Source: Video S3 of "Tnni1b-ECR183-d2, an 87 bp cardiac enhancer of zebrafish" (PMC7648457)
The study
The authors compare zebrafish and human genomes around tnni1b, a troponin I gene, to find conserved non-coding DNA. They test candidate fragments by placing them before a basic promoter (E1b) and GFP, injecting the construct with tol2 mRNA into one-cell zebrafish embryos, and checking whether and where GFP appears.

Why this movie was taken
It shows a live injected embryo at 72 h post-fertilization (hpf), carrying the 87 bp fragment tnni1b-ECR183-d2; companion movies show 24 and 48 hpf. Green is GFP made under control of the fragment. This is an injected embryo, not a stable line, and no red reporter is described for this experiment. Single panel, whole embryo in side view, fluorescence microscope; pigment was reduced with phenylthiourea. The authors say black dots are dirt on the lens. The yellow-green field is not explained. Frame interval, playback speed and scale are not given.

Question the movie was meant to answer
Does the fragment drive GFP at this stage, where in the embryo, and how does the signal look over the recording?

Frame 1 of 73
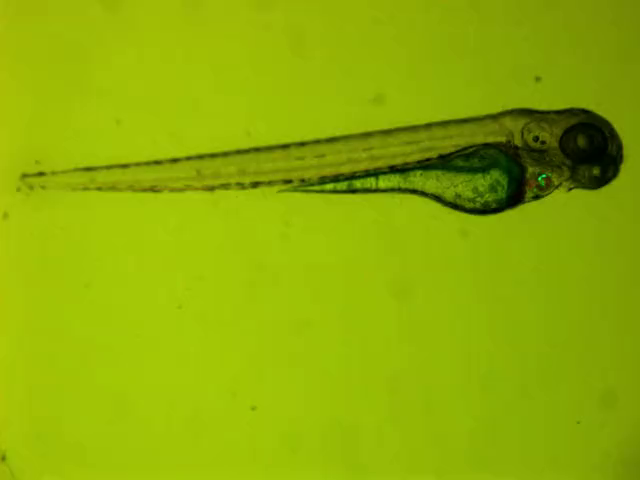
The 87 bp fragment appears to be driving GFP in the heart of this 72 hpf embryo. A small, intense, curved patch lies below the ear vesicle, between the lower head and the front of the yolk, where the heart sits. At this stage a zebrafish heart normally has a beating atrium and ventricle that push blood through the gills and body. Its muscle cells contract when calcium releases the troponin brake on actin and myosin. Troponin I is the inhibitory part of that brake, and its genes need enhancers that restrict them to the right muscle. The experiment asks whether this fragment is such an enhancer: E1b alone is a weak promoter, so strong local GFP suggests that activators in those cells use the fragment.

The signal is broken into pieces rather than outlining a whole chamber, probably because the injected DNA entered only some heart precursors. Chamber identity cannot be settled here. The trunk muscle shows no comparable patch, although the bright field could hide weak expression. The yolk's diffuse glow is more likely autofluorescence than reporter. The embryo looks well formed, with a straight trunk, an eye, otoliths and no obvious heart swelling; one frame cannot show beating.

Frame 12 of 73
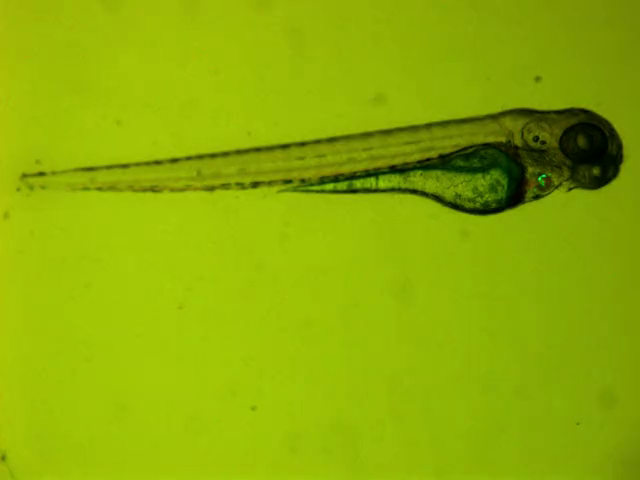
The heart begins to beat late in this interval, and blood shows it before the GFP-positive cells do. For about the first eight frames the blood pools and labelled cells stay as in frame 1. Then the pool nearer the yolk pales and shrinks by roughly a fifth by frame 10, and stays so to frame 12. With no red reporter here, its dark tint is probably haemoglobin, so this is most simply blood leaving the inflow side, probably the atrium. The eye, ear and yolk do not move, so the change belongs to the heart.

The GFP cells keep their hook shape and brighten only slightly next to the paling pool, perhaps because less blood absorbs their light. They therefore give little evidence of wall motion yet, and do not show whether they are muscle, lining or outer covering. The signal stays confined to the heart with no new site in the trunk. Without a frame interval, the heart rate cannot be given in beats per minute.

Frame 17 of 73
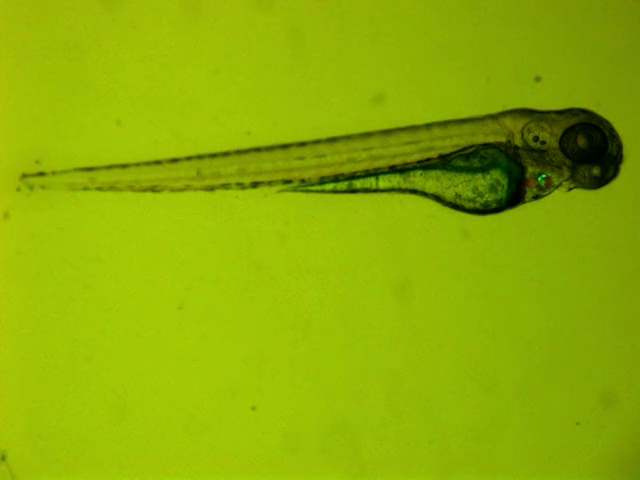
The heart passes into the next phase of its beat: the pool nearer the yolk refills, and the lower limb of the GFP hook now shifts slightly toward the yolk. The pool regains its dark tint by frame 13. At the same moment the lower labelled cells become fainter and more diffuse, while the bright upper cells hardly move, and by frame 17 the lower cells are returning. One part of the wall is therefore moving more than another, as expected if the ventricle contracts after the atrium. The upper cells may sit on a better anchored part, such as near the junction of the chambers.

Venous blood enters the zebrafish heart from the yolk side, so the pool there is probably the atrium and the rounded, blood-filled area beside the GFP cells the ventricle. The labelled cells lie on its yolk-facing side, but the chamber outlines are too coarse to be sure. The fragment's output has not visibly changed: GFP remains confined to the heart, with no new site in the trunk.

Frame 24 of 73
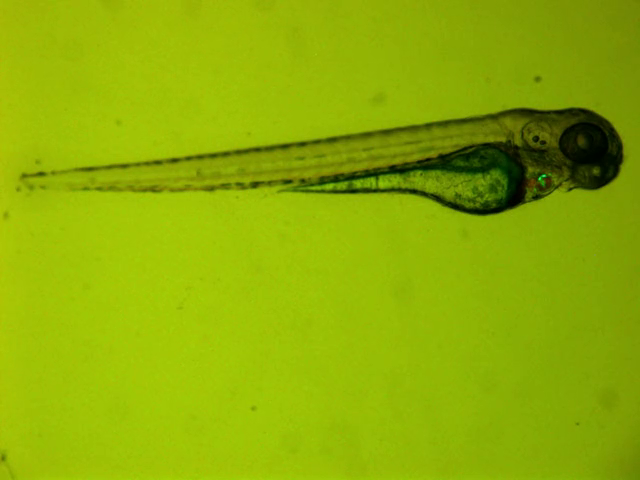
The heart finishes its beat and comes to rest. By frame 19 the lower limb of the GFP hook is back in place and the blood pool nearer the yolk is dark again; from there to frame 24 neither changes beyond a faint sharpening of the image. This looks like the filled, relaxed phase between beats. However, some successive images of the heart are identical, so part of the stillness may be a repeated picture.

The return of the same cells to their places argues against migration or a change in the amount of GFP. Blood again lies both beside the labelled cells, possibly in the ventricle, and against the yolk, possibly in the atrium. This does not separate heart muscle from the lining or outer covering.

The trunk does not twitch, so body movement does not drive the patch; the embryo may be anaesthetised. The fragment's output is unchanged, with visible GFP limited to part of the heart.

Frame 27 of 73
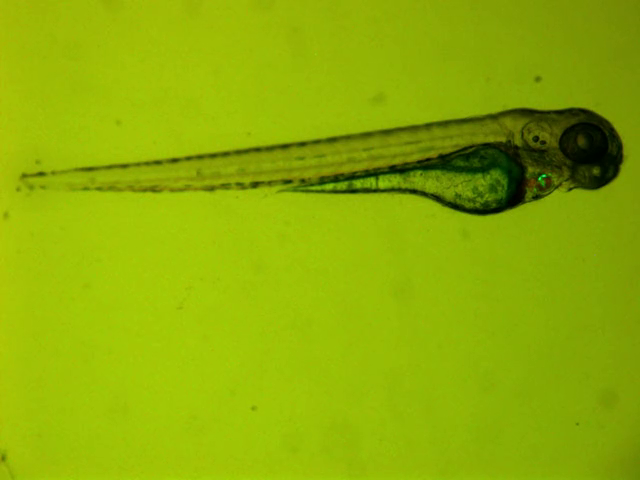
The heart stays at rest, with no visible change in the fragment's output. The GFP-positive cells keep the same hook and both blood pools keep their extent throughout, even when the rest of the image refreshes. This continues the pause that followed the last beat, so a full beat takes many frames here and not just a few. A rate still cannot be given, because the time between frames is unknown.

The pool next to the yolk is as dark as at any point so far, as expected of a filled inflow chamber waiting for its next contraction. Placing the GFP cells in the ventricle remains likely but unproven. The trunk and the rest of the head stay still and show no new GFP.

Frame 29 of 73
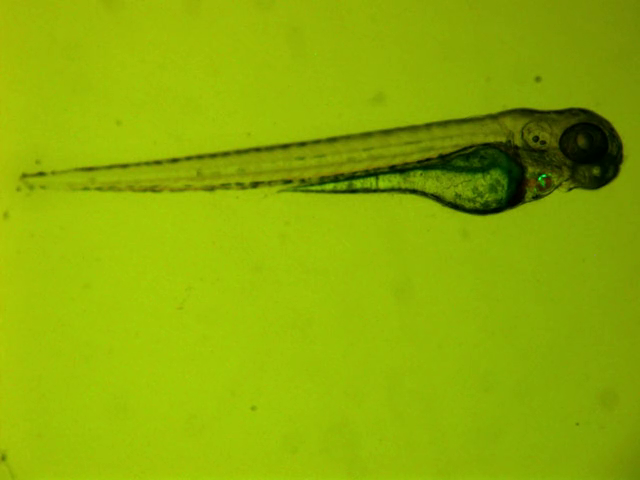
A new beat begins on the inflow side: blood nearer the yolk starts to pale, while the GFP-positive cells stay where they were. The pool there shrinks by roughly an eighth in the last frame of the interval, and the blood in the hollow beside the labelled cells hardly changes. This is how the earlier beat began, with the yolk-side pool changing before the lower GFP cells moved. It is therefore most likely the start of atrial contraction, with blood being pushed onward, and not contraction of the wall that carries the label.

GFP made under the fragment's control remains confined to the same part of the heart, with none newly visible in the trunk muscle. That constancy is expected, because existing GFP protein outlasts many beats. These frames add evidence about the order of events in the beat, but none about a change in enhancer activity.

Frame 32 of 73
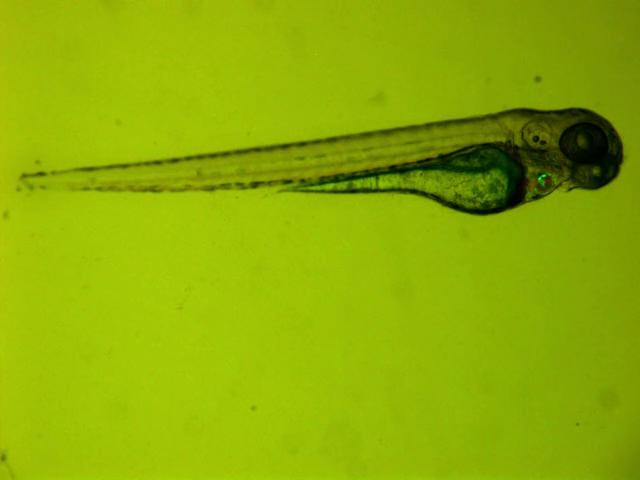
The heart's inflow side empties further, probably at the peak of atrial contraction. The blood nearer the yolk is now pale over about a third less area than at rest, and the GFP-positive cells beside it look slightly brighter. The labelled cells do not swing out and back: they hold their hook, with only a small shift, while the ear, eye and yolk stay put. Part of their brightening could come from thinner blood absorbing less of their light, so it need not mean more GFP.

The picture matches the pale phase of the earlier beat, which began 22 frames before. One beat therefore probably takes about 22 frames, unless the sparse image updates hide faster beats. In larval zebrafish the two chambers contract alternately and atrial contraction does most of the filling of the ventricle (PMC8771564), so the blood leaving this pool has probably entered the neighbouring chamber.

The fragment's output shows no visible change: GFP stays in the same part of the heart, and the trunk muscle shows no new signal.

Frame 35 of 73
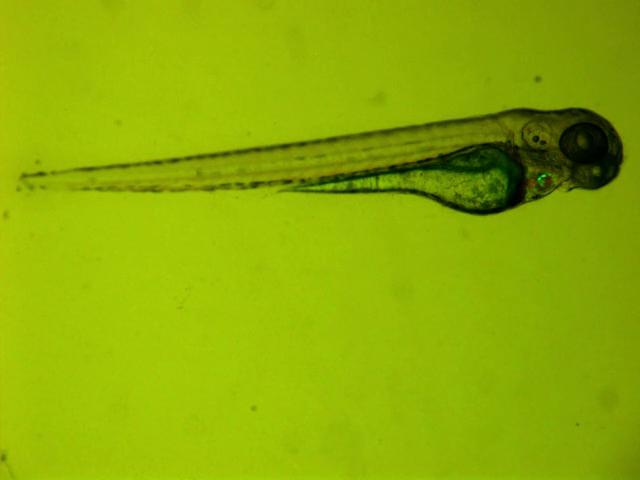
The heart moves from atrial to probable ventricular contraction. The pool nearer the yolk begins to refill, while the lower limb of the GFP hook shifts toward the yolk, becomes fainter and spreads. The bright upper cells hardly move, so the label does not slide as one block, and the eye, otoliths and yolk hold still. The shift is only about one-twentieth of the chamber's width. It repeats what the same cells did in the previous beat, which fits one fixed, mosaic set of cells on a bending wall and not cells carried along in the blood.

The blood below the hook also lightens slightly as the yolk-side pool darkens. A chamber near the label that loses blood just as the inflow side gains it is what an atrium and a ventricle would show. The GFP cells therefore probably lie on the yolk-facing side of the ventricle or near its junction with the atrium, though the change is small.

GFP remains in the same part of the heart, with no new signal visible in the trunk muscle.

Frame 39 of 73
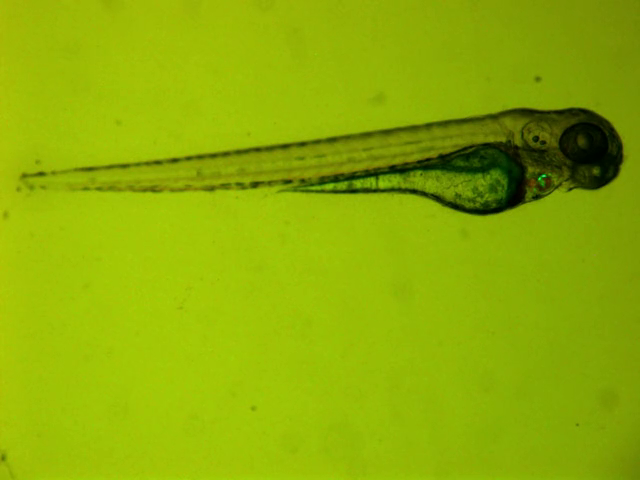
The heart relaxes from the last contraction, and the GFP-positive cells return toward their resting places. The lower limb of the hook moves back from the yolk side and brightens, while the upper cells, ear, eye and yolk stay still. This recovery runs in one direction, in a single visible step, so it is the second half of one beat and not several beats. It weakens the idea of lost or newly made GFP, since the faint cells brighten again within a few frames.

Blood nearer the yolk continues to darken as the inflow side refills, while the hollow beside the labelled cells stays filled. That is the expected state of both chambers after the ventricle relaxes, although the cells' chamber is still not proven.

The fragment's output has not visibly changed: GFP stays in the same part of the heart and none appears in the trunk muscle, though weak expression elsewhere could be lost in the bright field.

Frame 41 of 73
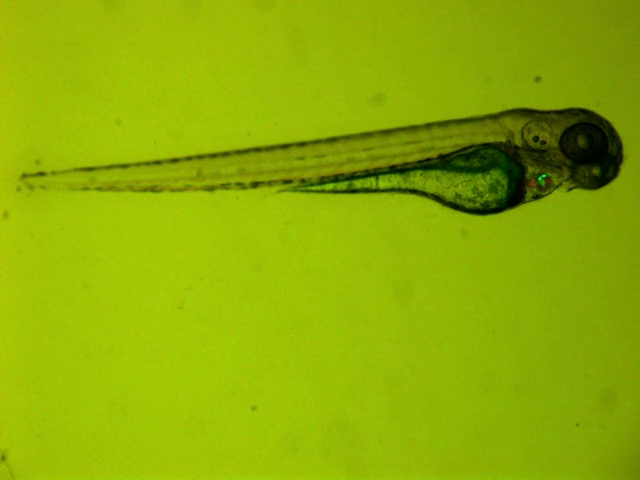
The heart completes its relaxation and refills. The lower limb of the GFP hook settles back into its resting position, and the blood nearer the yolk reaches its full dark extent. The cells do not swing out again in this interval. Their return to the place they held before the beat fits elastic recovery of one fixed set of labelled cells, while the eye, otoliths and yolk stay still.

The inflow pool has now gone through a whole cycle, paling before the lower GFP cells moved and darkening again as they shifted and recovered. This order supports an atrium that empties first and a ventricular wall that carries the label. However, the rounded chamber itself changes too little to measure how much blood it ejects.

The fragment's output has not visibly changed, with GFP still confined to the heart and none newly visible in the trunk muscle.

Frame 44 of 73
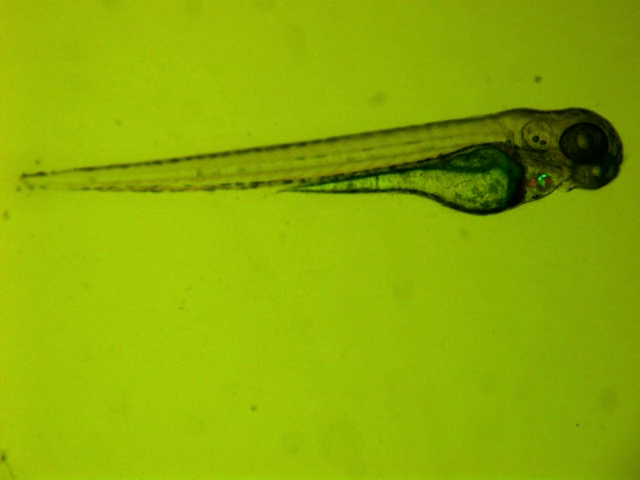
The heart is at rest between beats, and the GFP-positive cells stay in one place. They keep the hook they had at the end of the last beat, while the eye, otoliths and yolk also hold still. Only faint differences in sharpness separate the images, so no contraction occurred that the recording could show.

Blood fills both the hollow beside the labelled cells and the pool toward the yolk, as expected of two relaxed chambers. The pause follows the previous beat at the same stage as the earlier one did, which supports a regular cycle with a quiet part of several frames.

GFP remains in the same part of the heart, with none newly visible in the trunk muscle. The fragment's output is visibly steady, as expected for a long-lived protein over a short recording.

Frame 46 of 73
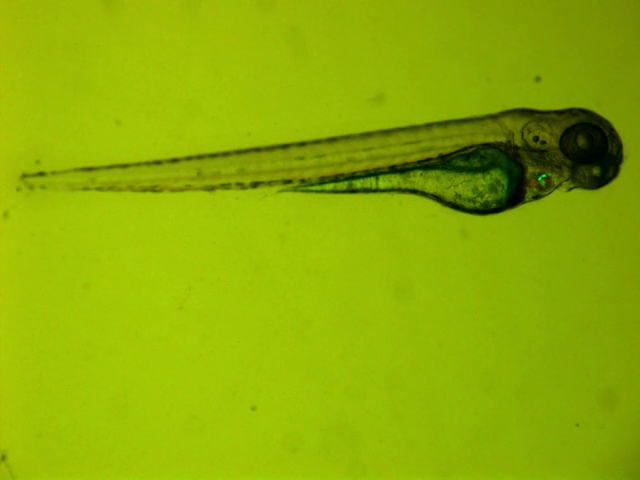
The heart remains at rest: the GFP-positive cells and both blood pools do not visibly move or change in extent. The small brightness differences are no greater than those in still parts of the embryo, so they are not another beat. This prolongs the quiet part of the cycle and shows that the labelled cells return to one stable position between beats. It gives no rate, because the time between frames is unknown.

The fragment's output has not visibly changed: GFP stays in the same part of the heart, and none appears in the trunk muscle. The cells' chamber gains no new evidence here.

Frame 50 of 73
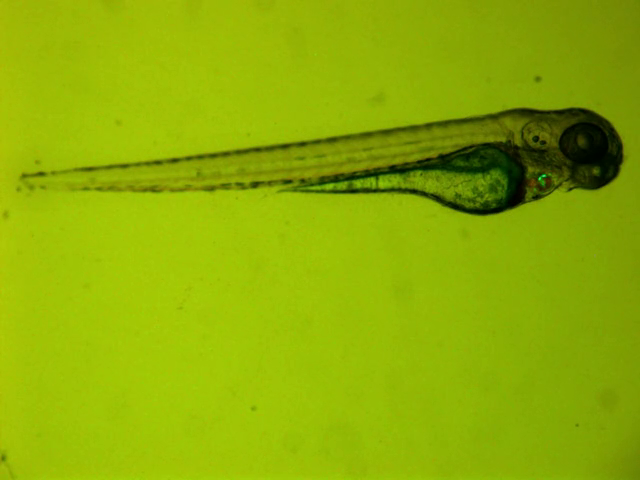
The heart is still at rest, with the GFP-positive cells in the same hook and both chambers apparently filled. The label does not draw together and spread again in this interval. Such stillness, after the clear movement of the last beat, marks a long relaxed phase and not a stopped heart. Because the label sits in the same place throughout the pause, the earlier shifts can be attributed to contraction and not to drift of the embryo.

Blood lies in the hollow beside the labelled cells and toward the yolk, without exchange, as expected before the next atrial contraction. The fragment's output has not visibly changed: GFP stays in the same part of the heart and none appears in the trunk muscle, though weak expression there could be hidden by the bright field.

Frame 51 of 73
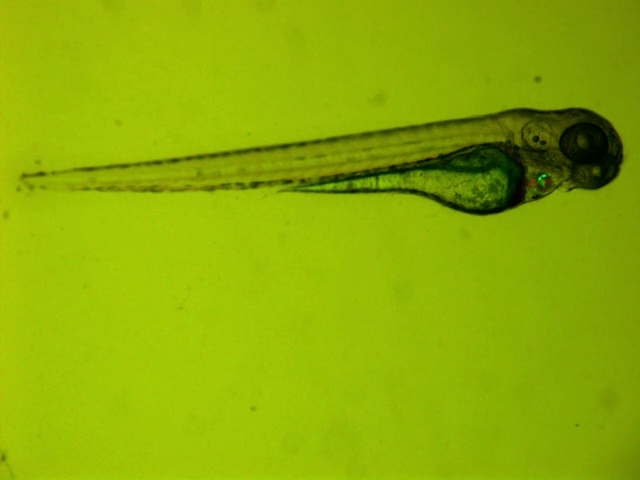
The next beat starts in this single step. Blood nearer the yolk pales and loses about a tenth of its dark area, while the GFP-positive cells keep the same hook and the blood beside them is unchanged. This matches the start of the previous beat, 22 frames earlier, when the yolk-side pool also changed before the lower labelled cells moved. It is therefore probably the onset of atrial contraction, with the labelled wall still relaxed.

The fragment's output has not visibly changed: GFP stays in the same part of the heart, and the trunk muscle, which also holds still, shows no new signal. The stillness of the labelled cells at this point suggests that they are not on the part of the atrium that contracts first.

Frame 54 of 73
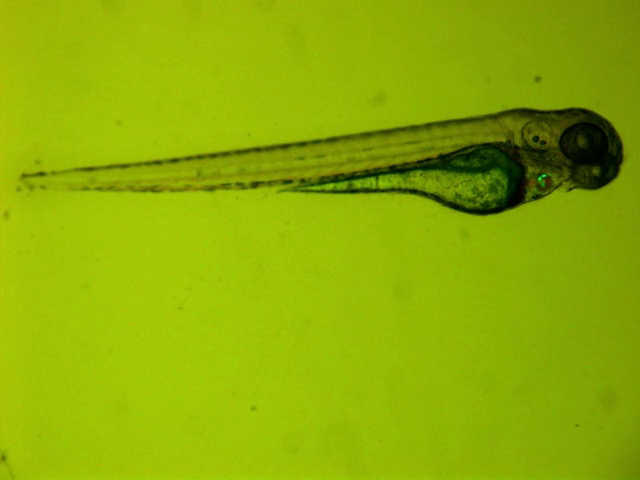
The heart's inflow side goes on emptying, probably near the peak of atrial contraction. The blood nearer the yolk is now pale over about a third less area than during the pause. The GFP-positive cells keep their hook with only a slight shift of its lower limb toward the yolk, and the ear, eye and yolk stay put. The small labelled spot below the hook, between the two pools, stands out more, perhaps because less blood now covers it.

This state repeats the one seen 22 frames before, as did the start of this beat. Two matching stages support a regular rhythm of about 22 frames per beat. The fragment's output has not visibly changed: GFP stays in the same part of the heart, with none newly visible in the trunk muscle.

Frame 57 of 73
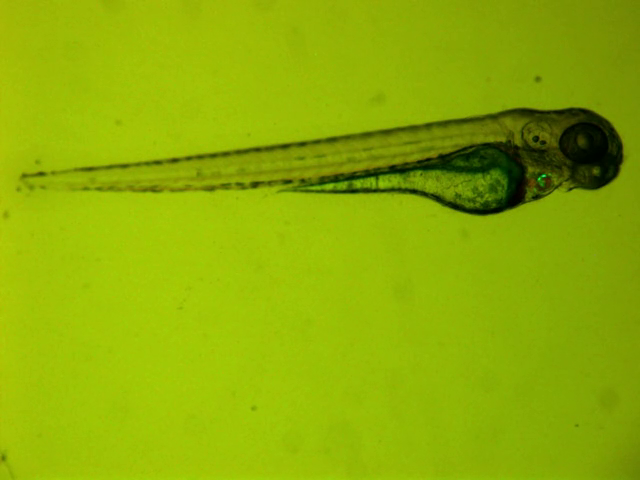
The heart goes on to probable ventricular contraction. The lower limb of the GFP hook shifts slightly toward the yolk, becomes fainter and spreads, while the bright upper cells hardly move and the otoliths, eye and yolk stay put. The pool nearer the yolk begins to refill, and the blood below the hook lightens. The same sequence occurred in the previous beat, so the pools now show a repeated exchange: the inflow side pales first, then darkens as the chamber beside the label gives up a little blood.

That order makes the yolk-side pool the likely atrium and the labelled chamber the likely ventricle, with the cells on its yolk-facing side. It does not prove that they are muscle. Loss of GFP from the lower cells is unlikely, because the protein would not disappear within a few frames and the same dimming was reversed after the last beat. GFP remains confined to the heart, with none newly visible in the still trunk muscle.

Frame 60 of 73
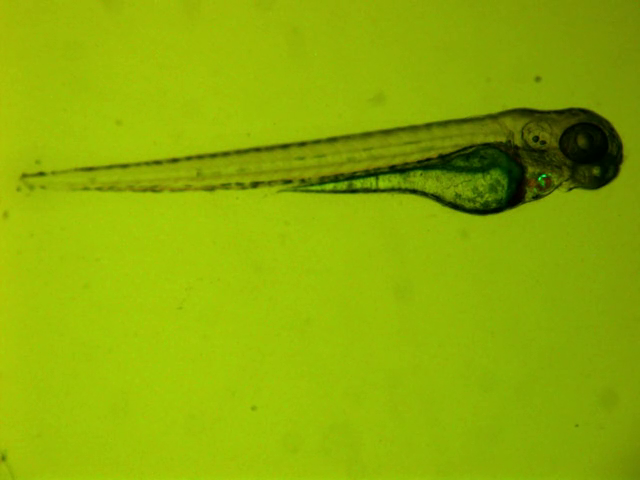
The heart relaxes, and the GFP-positive cells return to their resting arrangement. The lower limb of the hook moves back from the yolk side and brightens again, while the upper cells, ear, eye and yolk stay in place. This supports the view that its dimming in the last note came from the wall shortening or tilting, not from lost GFP. The step from displaced to nearly resting is as large as other steps within a beat, so it is real recovery.

Blood nearer the yolk darkens to its resting extent as the inflow side, probably the atrium, fills. The hollow below the hook also darkens again, which fits a relaxed ventricle. The fragment's output is visibly steady: GFP stays in the same part of the heart, and the still trunk muscle shows no new signal.

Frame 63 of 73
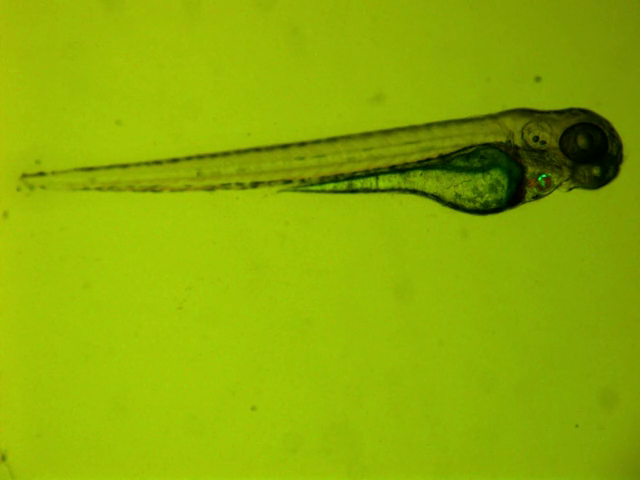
The heart has come to rest after the beat, and the GFP-positive cells barely change. The lower limb of the hook settles the last small distance into its resting place and stays visible throughout; it does not disappear and return in this interval. The blood pools beside the cells and toward the yolk keep their extent, while the otoliths, eye and yolk hold still.

This is the third time the heart has paused with the label in this position, so the relaxed state between beats is reproducible. The stillness gives no new evidence about the chamber or the cell type. The fragment's output has not visibly changed: GFP stays in the same part of the heart, with none newly visible in the trunk muscle.

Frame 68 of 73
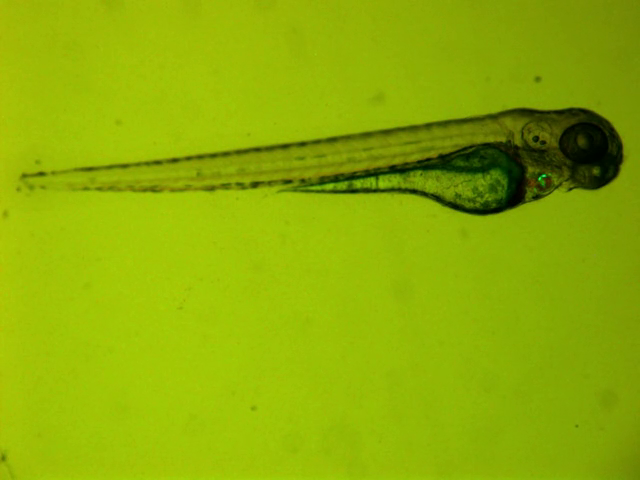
The heart remains in its pause between beats. The GFP-positive cells keep the same hook, without gathering or reopening, and the otoliths, eye and yolk stay still. Their faint brightness changes are no larger than those in still tissue, so they add no phase of the beat and no rate.

Blood fills the hollow beside the cells and the pool toward the yolk, with no exchange while both chambers are relaxed. The fragment's output has not visibly changed: GFP stays in the same part of the heart, and the still trunk muscle shows no new signal, though weak expression there could be hidden by the bright field.

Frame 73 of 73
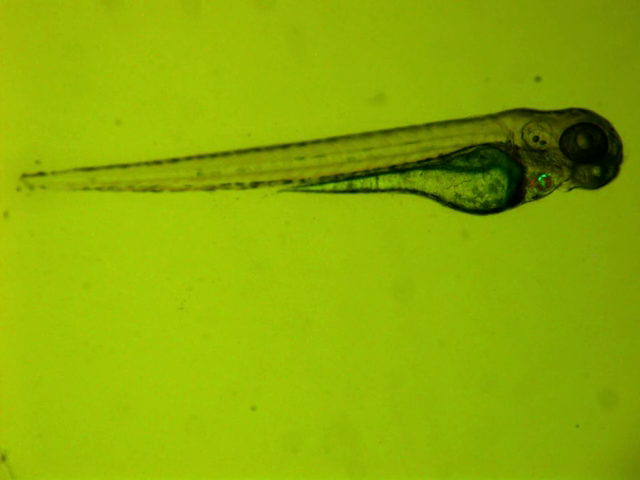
The heart is at rest as the recording ends, with the GFP-positive cells unmoved beside the blood-filled hollow and the ear, eye and yolk still. The earlier beats followed each other by about 22 frames, so the next atrial contraction would be due about now, but no start of it is visible.

Over the whole movie, one fixed, mosaic set of labelled heart cells is seen through three beats. In each, the blood pool nearer the yolk pales, then the lower labelled cells shift slightly and recover, while the upper cells hardly move. GFP brightness varies with the beat by less than a tenth around its mean, without lasting gain or loss, and none becomes visible in the trunk muscle. In this 72 hpf embryo the 87 bp fragment therefore appears sufficient, with E1b, for expression in part of the heart, probably in ventricular muscle, by recruiting activators present there. A single injected embryo cannot exclude effects of where the DNA inserted or of E1b alone. Because GFP is long-lived, the fragment may have been active earlier rather than at this moment.

